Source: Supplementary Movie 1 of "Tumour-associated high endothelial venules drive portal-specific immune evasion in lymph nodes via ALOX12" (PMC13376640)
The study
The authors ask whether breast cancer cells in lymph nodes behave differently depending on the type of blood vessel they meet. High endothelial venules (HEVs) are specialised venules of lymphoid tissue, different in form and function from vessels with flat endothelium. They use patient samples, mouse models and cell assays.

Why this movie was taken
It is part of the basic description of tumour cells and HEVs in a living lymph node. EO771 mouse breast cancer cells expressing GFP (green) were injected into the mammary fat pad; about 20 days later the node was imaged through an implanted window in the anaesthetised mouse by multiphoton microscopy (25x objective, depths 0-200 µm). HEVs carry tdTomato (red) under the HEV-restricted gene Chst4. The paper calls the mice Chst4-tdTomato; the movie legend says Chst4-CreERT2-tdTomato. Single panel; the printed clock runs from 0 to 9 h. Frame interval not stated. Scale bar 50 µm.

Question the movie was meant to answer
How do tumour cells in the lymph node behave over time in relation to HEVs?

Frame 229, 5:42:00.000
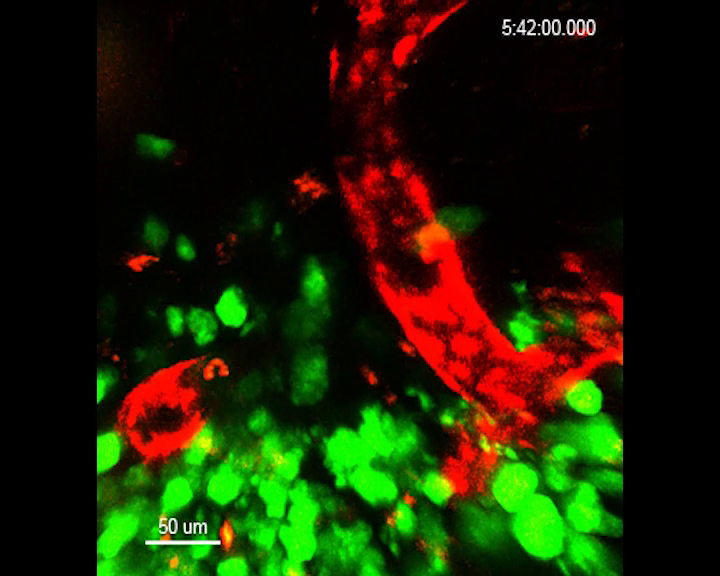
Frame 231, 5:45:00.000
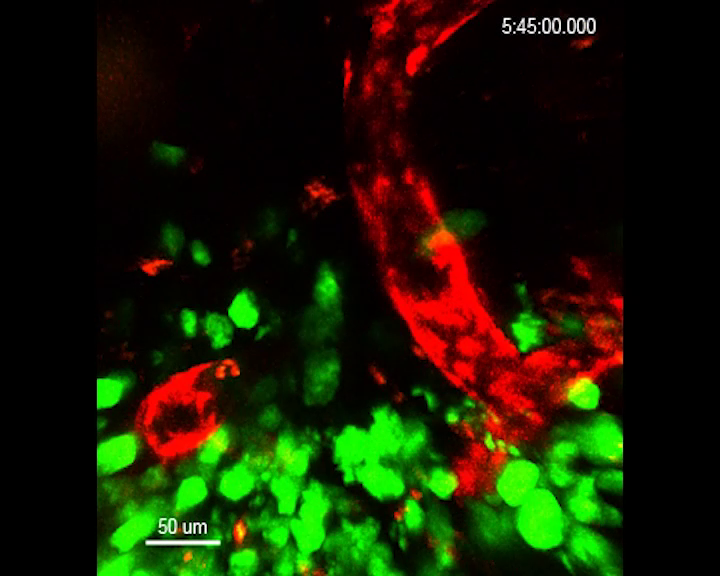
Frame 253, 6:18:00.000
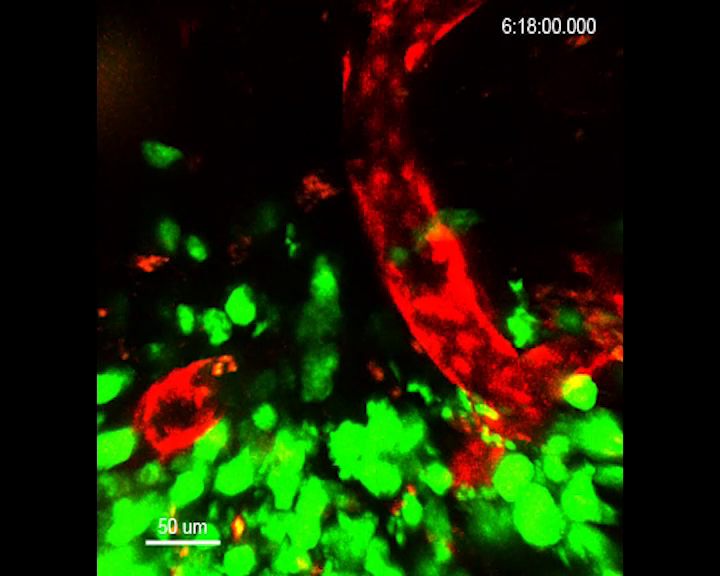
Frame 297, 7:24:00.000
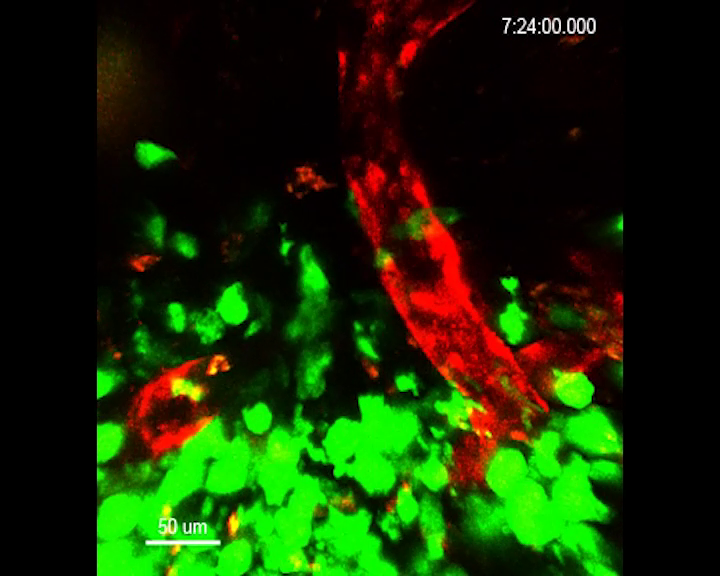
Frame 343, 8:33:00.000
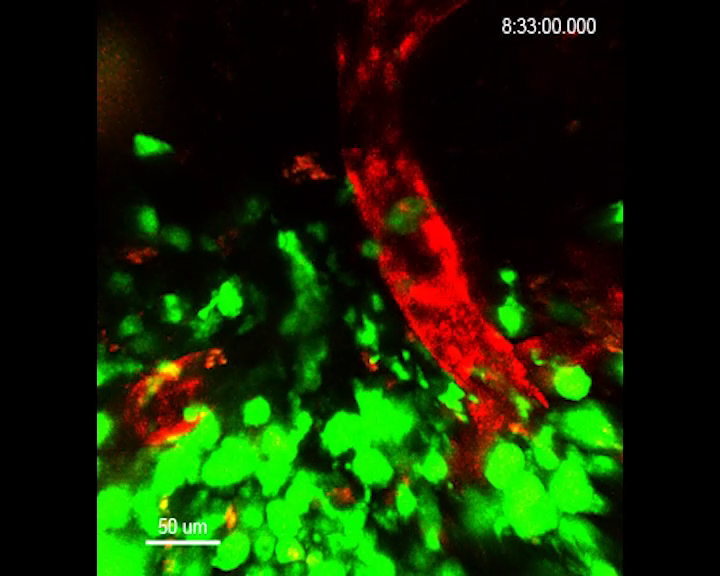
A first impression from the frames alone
A small GFP-positive body separates from the lone cell's process, crosses the HEV and ends outside the far wall. Frames: a thin beaded strand appears about 5:48, its tip rounds up, separates by about 6:24, reaches the opposite wall by about 7:24 and lies just outside by about 8:00. Known: blood flow should sweep away a free piece, and motile cytoplasts and phagocytes can carry tumour material. Inference: a motile tumour fragment, a leukocyte that took a bite of tumour cell and then transmigrated through the HEV, or an object moving above or below the vessel. Crossing the vessel and passing a second wall would be unusual for debris.

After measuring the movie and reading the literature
Tumour-cell bud crosses a lymph node vessel outline
In one measured case, a round green body about 10 µm wide grew out of a tumour cell on a lymph-node blood vessel, lost its visible link and crossed the vessel's outline over three hours, but the flat movie cannot show whether it was ever free or inside the vessel.

The tests that would settle this event cannot be run: there is no z-stack, nuclear marker, leukocyte label or luminal tracer for it. What follows is one measured body, in one movie, in the image plane.

A lone GFP-positive tumour cell lies against the long HEV and slowly moves across the outline of its near wall. At about 5.8 h a thin process grows from its inner tip, and within ten minutes its end swells to a round body. The site is dark until 5.75 h, and signal appears in order at the tip, the neck and the body. The visible neck fades by about 6.5 h. The body, 10-12 µm across, moves to the far wall at about 7.5 µm/h. Its centre passes from 18 µm inside the wall's outer edge at 6 h, to the edge at about 8.2 h, to 4 µm outside at 9 h, still touching the wall. The observation is right, except that complete exit is not shown.

Three measurements bear on its nature. Body and parent keep a spacing of 33-38 µm. The body gains green from 6.0 to 6.6 h while the parent loses it. Both move at the paper's tumour-cell speed of about 9 µm/h, whereas lymphocytes cross HEV endothelium in 1.5-3 min. I infer that a leading bleb or lobe of the same cell, still coupled to it, is the best guess (about 40%).

Several results speak against it or stay neutral. No bridge is seen after 6.5 h. The green budget does not balance, and the body's share falls again after 8.1 h, as a change of depth would give. Green and red superimpose. Two neighbouring cells and a red object outside the vessel shift by 22-23 px, against 32 for the body, so movement of one tissue layer over another could explain much of the path. The wall's red rises as the body arrives, but it was already changing before.

By eye only, one other body seems to cross the wall of the left HEV, and one round body appears in its lumen. Small green bodies also multiply after about 5 h, after a brightness jump at 3.85 h; damage may contribute and is untested.

Supplementary Fig. 2b shows this field and marks the parent but not the body; the orthogonal views in Fig. 2a are of another field. The nearest paper opened describes whole tumour cells entering and leaving endothelial cords in culture (PMC8331046). What is left as new is a single in-plane example at an HEV. The original z-stack would be the decisive test.

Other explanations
1. Body passing above or below the vessel, or tissue layers shifting relative to each other (about 30%). For: green and red superimpose and vessel pattern remains visible under the parent, as in a projection or thick section; two cells left of the vessel drift -22 and -23 px and one red object -23 px, against -32 px for the body and -43 px for the parent, so shift could account for much of the movement. Against: co-located red moves only about -4 px in block tracking. Red at the crossing patch rises 70 to 160 as the body arrives, but it was already drifting 44 to 83 from 3.9 to 5.4 h, so this is weak.
2. Free anucleate tumour fragment (about 15%). For: no bridge after 6.5 h; small GFP objects rise from about 17-26 per frame before 4 h to about 47-65 after 5.5 h (gain-sensitive; also visible). Against: keeps step with the parent; gains GFP after separation; not swept along the vessel, unless flow had stopped (flow is not labelled).
3. Leukocyte carrying tumour material (about 8%). For: size and round shape. Against: crossing takes over an hour, not minutes; it grows from the parent's tip.
4. Damage blebbing as the sole cause (about 7%), and a possible contributor to any of the above. For: small bodies multiply after the 3.85 h brightness jump, and the left HEV wall breaks up late. Against: the parent stays compact and keeps moving. Not tested: no viability marker.

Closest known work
Nearest opened paper: PMC8331046 (passages). MB-231 cells penetrate, move within and leave HUVEC cords in 3D culture. Same: tumour material enters endothelium on one side and leaves on another. Differs: whole cells, culture, cords without lumen or flow.
PMC13376640 (source, opened): same field, parent cell marked as intravasating; the body is not mentioned.
PMC9715433 (passages): T and B cells cross HEVs in vivo within minutes. Differs: leukocytes, blood to tissue, far faster.
PMC7649363 (passages): breast cancer cells disseminate from lymph node metastases by blood vessels. Differs: no wall-to-wall crossing in the passages read.
PMC4484459 (not opened; abstract): large oncosomes of 1-10 µm shed from blebs. Differs: not imaged in an HEV.
Motile tumour cytoplasts in lung vessels are recalled from memory; that paper was not in the open collection, an untested lead.
Left as new: one in-plane example of a body budding from a tumour cell and crossing an HEV outline.

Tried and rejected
Whole-image drift as the full cause: rejected, since motion remains after vessel registration; local tissue shift is NOT rejected. Independent object fading into focus at the site: not supported, since green appears in order from tip to neck to body within about 10 min. Splice: frames are duplicated in pairs, and the kymograph runs without a break from 5.75 to 9 h. GFP bleed into red: rejected, red under the body outside the wall is 18. Block and centroid tracking lost several changing cells and is a rough guide only. Small-object count uses a gain-relative threshold and is not a clean rate. The left-HEV events were not measured. Searches for tumour fragments crossing vessels found no such HEV case; only openly licensed papers were searched.

